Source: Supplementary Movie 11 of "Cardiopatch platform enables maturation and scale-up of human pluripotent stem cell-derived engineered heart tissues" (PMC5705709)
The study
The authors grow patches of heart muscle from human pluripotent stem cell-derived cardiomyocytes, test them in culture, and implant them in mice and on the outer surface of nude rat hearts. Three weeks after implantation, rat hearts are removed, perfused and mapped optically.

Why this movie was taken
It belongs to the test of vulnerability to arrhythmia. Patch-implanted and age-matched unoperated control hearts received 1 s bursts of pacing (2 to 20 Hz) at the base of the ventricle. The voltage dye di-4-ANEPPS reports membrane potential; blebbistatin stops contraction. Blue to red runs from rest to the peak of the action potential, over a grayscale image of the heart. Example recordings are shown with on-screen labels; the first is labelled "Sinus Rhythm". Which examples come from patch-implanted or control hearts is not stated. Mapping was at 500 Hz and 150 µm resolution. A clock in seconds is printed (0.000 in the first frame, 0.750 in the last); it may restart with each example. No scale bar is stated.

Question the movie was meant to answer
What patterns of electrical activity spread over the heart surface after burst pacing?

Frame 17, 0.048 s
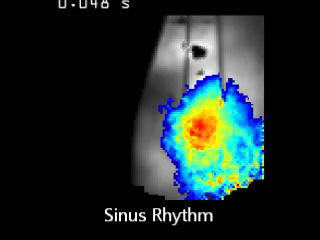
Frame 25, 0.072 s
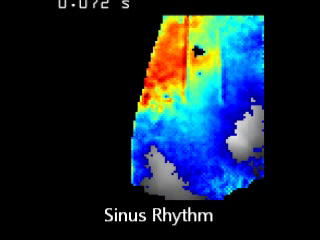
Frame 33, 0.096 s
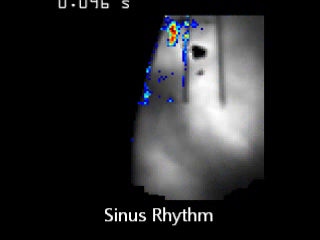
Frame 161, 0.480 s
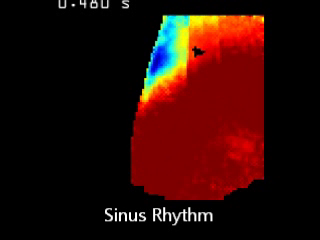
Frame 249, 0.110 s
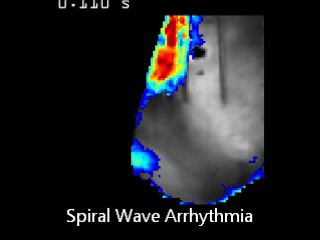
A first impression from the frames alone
A basal spot that stays depolarised after sinus beats lies close to where tachycardia laps restart. Frames: after the first sinus beat, a compact basal spot stays near peak at 0.096 s and is still present at 0.114 s, when the rest is polarised. Almost the same spot is again near peak at 0.528 s after the second beat, so it is reproducible and not random noise. In the spiral-wave example, the lap near 0.416 s starts as a compact basal spot slightly toward the apex from it, with almost all other visible tissue polarised; the laps at 0.008 and 0.110 s also involve this flank early. Established knowledge: prolonged depolarisation beside recovered tissue can drive current into it, and poorly coupled tissue can sustain steep gradients. Inference: a slowly repolarising or weakly coupled basal site could be a focus, a reflection site or the exit of a hidden path. The notes treated the lingering spot as probably weak signal and did not link it to the lap origin.

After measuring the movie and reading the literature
Lingering basal spot does not drive tachycardia laps
In one rat heart movie a small spot near the base stays coloured after both of two normal beats, but during the arrhythmia clip it goes dark before all six laps that can be checked and leads none of seven alone, so it is unlikely to restart the laps; whether the lingering colour is real voltage or artefact cannot be settled from the movie.

What could not be tested comes first. The movie has no raw fluorescence, electrode or histology, so the cause of the lingering colour is open, and colours hide low-level depolarisation.

The spot itself is there. In 2 of 2 sinus beats a compact basal core stays lit for 66 and 90 ms while its surround lasts 36 and 54 ms. It rises with its neighbours and falls late. Because I had picked it for being late, I defined it from each beat alone and tested it in the other; the difference held, and none of 3000 placements elsewhere lasted as long in beat 2. The two clips register without shift, so the same site can be followed into tachycardia.

There the proposed role fails. A site that restarts a lap by lingering must still be depolarised when the lap begins. No core pixel is lit for 30-54 ms before 6 of 6 testable laps. A looser core reaching the heart margin gives 5 of 6. Nor does the spot lead: it trails in 5 of 7 laps, lights with a larger patch in 2 of 7, and is first alone in none. In laps 1-3 activity climbs the left margin into the flank, as a wave passing round the unseen side would. Laps 5 and 7 start compactly near the spot; a hidden exit remains possible. The tail's excess falls from 30-36 ms to 0-12 ms, though the core stays among the longer flank sites in the last three laps.

On cause I lean only slightly to artefact, about 50%. Shaft edges and margin linger too, the tail carries a second hump, and motion is known to distort repolarization but spare the upstroke. Several measurements go the other way. The spot is bright, lies inside the tissue and is not on an unusual gradient, inner duration follows neither brightness nor gradient, and the hump is confined to the core. A truly long action potential that shortens at fast rates is nearly as likely, about 42%.

The opened text, Figure 7 and peer review file do not report the spot; Supplementary Figure 18 was unavailable. The nearest opened paper shows triggers arising at repolarization borders in pig ventricle. What is left as new is one unexplained spot in one heart, without a shown arrhythmic role. Interest is low.

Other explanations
1. Truly long local action potential at sinus rate that shortens in tachycardia (about 42%). For: 2 of 2 beats, normal upstroke, compact, inside tissue; excess 30-36 ms falls to 0-12 ms; regional rate dependence is known in rat ventricle. Against: hump in beat 2; no raw trace; the two clips may be scaled differently. Untested: the link to rate.
2. The spot is a focus or reflection site for the laps (about 4%). For: same basal flank; co-first in 2 of 7 laps, in lap 4 as a separate patch. Against: dark before 6 of 6 testable laps; trails in 5 of 7; in laps 1-3 activity runs up the left margin into the flank.
3. The flank is the exit of a hidden path, unrelated to the tail (not exclusive; about 35% for laps 5 and 7). For: compact starts at (164,51) and (163,49). Against: arrival round the unseen side explains it as well. Needs a panoramic view, not available.
4. Graft, scar or atrial tissue at the spot (about 4%). For: basal position. Against: no marker or histology for this heart; paper finds no graft-host coupling.

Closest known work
PMC12048301 (opened), nearest: in pig right ventricle with drug-made repolarization differences, all 16 mapped fibrillation triggers arose at the border of altered and normal repolarization, compatible with phase 2 re-excitation. Same: relates a local repolarization difference to activation origin by optical mapping. Differs: it has raw traces and steep gradients at the origin; here the spot is dark before each testable lap. Left as new: at most one rat heart with an unexplained 1-2 mm tail.
PMC6456660 (opened): burst-paced rat hearts with regional APD restitution differences; whole ventricles, not a small spot.
PMC10952556 (opened): review; motion distorts baseline and repolarization, differs by site, spares the upstroke.
PMC7264405, PMC6010581, PMC6199960: search results only, not opened.

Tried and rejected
Random noise or selection of late pixels: rejected by cross-beat test and 0 of 3000 placements. Different view in the two clips: rejected, 0.0 px shift. Weak light: not supported. Pure per-frame colour rescaling: not supported, the core falls smoothly to zero. Correlations of duration with brightness and gradient of 0.41-0.65 included pixels outside lit tissue; they vanish inside. Whole-heart motion: not shown, hump is local, and motion cannot be measured on a still overlay. Spot never co-first: rejected, co-first in laps 4 and 6. Earlier figure of 36-72 ms dark time used a half-lit criterion; the stricter any-pixel criterion gives 30-54 ms.

